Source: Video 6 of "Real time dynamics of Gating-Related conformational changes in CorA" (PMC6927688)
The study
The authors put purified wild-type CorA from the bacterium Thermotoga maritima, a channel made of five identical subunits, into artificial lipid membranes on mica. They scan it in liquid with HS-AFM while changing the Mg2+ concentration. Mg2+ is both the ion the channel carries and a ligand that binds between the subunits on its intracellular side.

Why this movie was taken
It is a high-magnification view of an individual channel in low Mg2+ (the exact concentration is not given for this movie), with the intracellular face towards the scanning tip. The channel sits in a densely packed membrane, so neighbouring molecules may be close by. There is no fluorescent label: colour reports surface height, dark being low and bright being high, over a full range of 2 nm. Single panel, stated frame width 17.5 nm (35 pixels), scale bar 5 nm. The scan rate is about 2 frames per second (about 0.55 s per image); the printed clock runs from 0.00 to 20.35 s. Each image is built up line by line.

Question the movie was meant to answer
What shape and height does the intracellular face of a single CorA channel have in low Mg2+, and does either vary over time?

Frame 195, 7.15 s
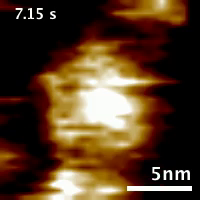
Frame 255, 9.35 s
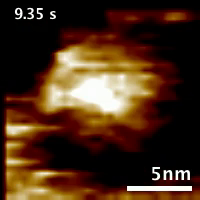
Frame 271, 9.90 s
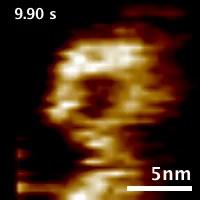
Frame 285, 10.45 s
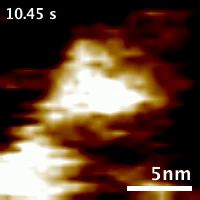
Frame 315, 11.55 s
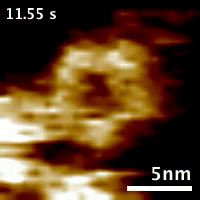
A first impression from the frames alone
The covered-centre shape may be two different states: one with the rim kept, one with the lower rim missing. Seen: at 7.15 s a clipped central peak about 4 nm across stands on a full body about 9-10 nm wide, and the lower rim is still present at intermediate height. At 9.35 and 10.45 s the centre again reaches the 2 nm ceiling, but the ground where the lower rim should be is low. When the centre empties, a thin lower edge shows at 9.90 s and a clear lower lobe at 11.00 s. The notes treat all of these as one recurring form. Inference: at 9.35 and 10.45 s the same lower domain may swing over the axis, so rim is traded for centre. At 7.15 s the centre gains height without an obvious matching rim loss, so a simple inward swing is a poorer fit. That form could be a vertical lift of domains, a rise of the whole molecule, or material sitting in the funnel mouth. The study describes asymmetric low-Mg2+ shapes, but a split between trading and non-trading covered forms could be new. Caveats: peaks are clipped, there are few events, and scans are omitted between 8.25 and 8.80 s.

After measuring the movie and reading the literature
Two raised shapes of a magnesium channel
When the middle of one magnesium channel rises, its lower edge is kept in three scans and drops in two others, but the paper already describes two raised shapes from these scans, and a lobe moving from rim to centre is neither shown nor excluded.

Three limits come first. The heights are clipped in the five scans that matter, there is one molecule, and the attempt to repeat the rim measure in other movies failed: 0 of 3 movies gave a usable test.

CorA is a ring of five subunits whose intracellular domains loosen when Mg2+ is removed. The first reader noticed that when the centre is filled, the lower rim is sometimes present and sometimes absent, and proposed two states, one trading a rim lobe for central height.

The observation holds. In five covered scans from 6.60 to 10.45 s the lower rim is kept in three (1.28, 1.50 and 1.09 nm) and low in two (0.73 and 0.85 nm), with the centre near 1.9 nm in all five. It is back at 1.30 and 1.42 nm in the rings of 9.90 and 11.00 s. The order survives alignment on the upper edge and all 243 analysis settings. The supposedly omitted scan at 8.80 s is in the file.

Two discrete states are not shown. Ten covered scans give graded rim values, and the ring at 12.65 s has a comparable loss. The trade is undecided. At 7.15 and 10.45 s the centre gains more than the lowered sectors lose in 99-100% of settings, so a simple swing fits poorly. At 9.35 s gain and loss are about equal (11.6 and 11.1 nm3), and at 1.10 and 19.25 s loss exceeds gain. Clipping hides further gain at 9.35 s, and rings alone scatter as widely. So the reader's grouping of 9.35 with 10.45 s as one trading form is not supported by volume. Which subunit moves is untested, and a change during the scan remains possible.

The paper already contains the main point. It prints these scans 1.10 s earlier on its clock and assigns 7.15 s to a round or star-shaped form with an elevated centre and 10.45 s to a form of reduced diameter. It counts both classes by Mg2+ concentration. Only the place of 9.35 s differs: it heads the Open-II row, although its lower rim is the lowest of the five. The authors call the assignments putative and expect further sub-structures.

The likeliest account is a flexible channel moving among the elevated shapes that the paper describes. A sub-form hidden within Open-II is left as new, but it rests on 1 scan of 1 molecule.

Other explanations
1. Graded, fast-fluctuating shapes rather than discrete states: about 50% (a statement about discreteness, compatible with the best explanation). For: intermediate rim values; unrelated shapes even at 250 ms and failed computational classification. Against: too few scans to exclude discrete states.
2. Change or movement during one scan, so that lower lines record another shape: about 20%. For: fluctuation faster than a scan; missing side along the slow axis; largest row drops 1.4-2.4 nm below the axis at 9.35 and 10.45 s. Against: similar drops in other scans, and the boundary is not one straight line.
3. Frame shift: under 10%; the deficit survives upper-edge alignment and all 243 settings.
4. Tip tracking or flattening beside high ground: about 10%. For: bright neighbours at lower left in both scans. Against: 11.00 and 11.55 s have bright neighbours and a clear lower rim.
5. Material in the funnel mouth at 7.15 s: about 5%; not tested. The ring is back at 8.25 s.
6. Rim traded for centre: about 30% at 9.35 s alone (11.6 gain against 11.1 loss, but clipped), about 15% as the account of both 9.35 and 10.45 s, since 10.45 s gains more than it loses in 99% of settings. The scans at 1.10 and 19.25 s lose more rim than the centre gains, so they do not exclude a trade, but the whole body is lower there.

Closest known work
PMC6927688 (opened) is nearest: same molecule, same scans, split into dome/star and reduced-diameter elevated forms. Left over: 9.35 s is shown as Open-II although its lower rim is lost, and rim against centre volume is not measured.
Matthies et al. 2016 (not opened; known here only through PMC6927688 and PMC8865849): two asymmetric Mg2+-free cryo-EM classes, averaged and static.
PMC4579555 (passages opened): asymmetric M. jannaschii CorA in low Mg2+, three combinations of taut and relaxed protomers; cryo-EM, another species, no dynamics.
PMC8865849 (passages opened): neutron scattering, NMR and simulation, an equilibrium of symmetric and asymmetric states with and without Mg2+; no single-molecule rim data in the passages read.

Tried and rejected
My first version said that centre gain exceeds rim loss in all three named scans and that every covered form needs lifting. That is withdrawn: at 9.35 s it holds in only 56% of settings, and at 1.10 and 19.25 s in 8% and 7%. First centre search caught a dark corner, not the hole, and its numbers are discarded. Linear fits of the colour table were spoiled by blended pixels; binned colours support a monotone red channel, and colour curves with exponents 0.7-1.5 were included in a check. Automatic dome search in Videos 8 and 7 took clipped patches, then patch edges and flat areas. Upper-edge alignment fails at 19.25-20.35 s, where neighbouring ground joins the molecule.

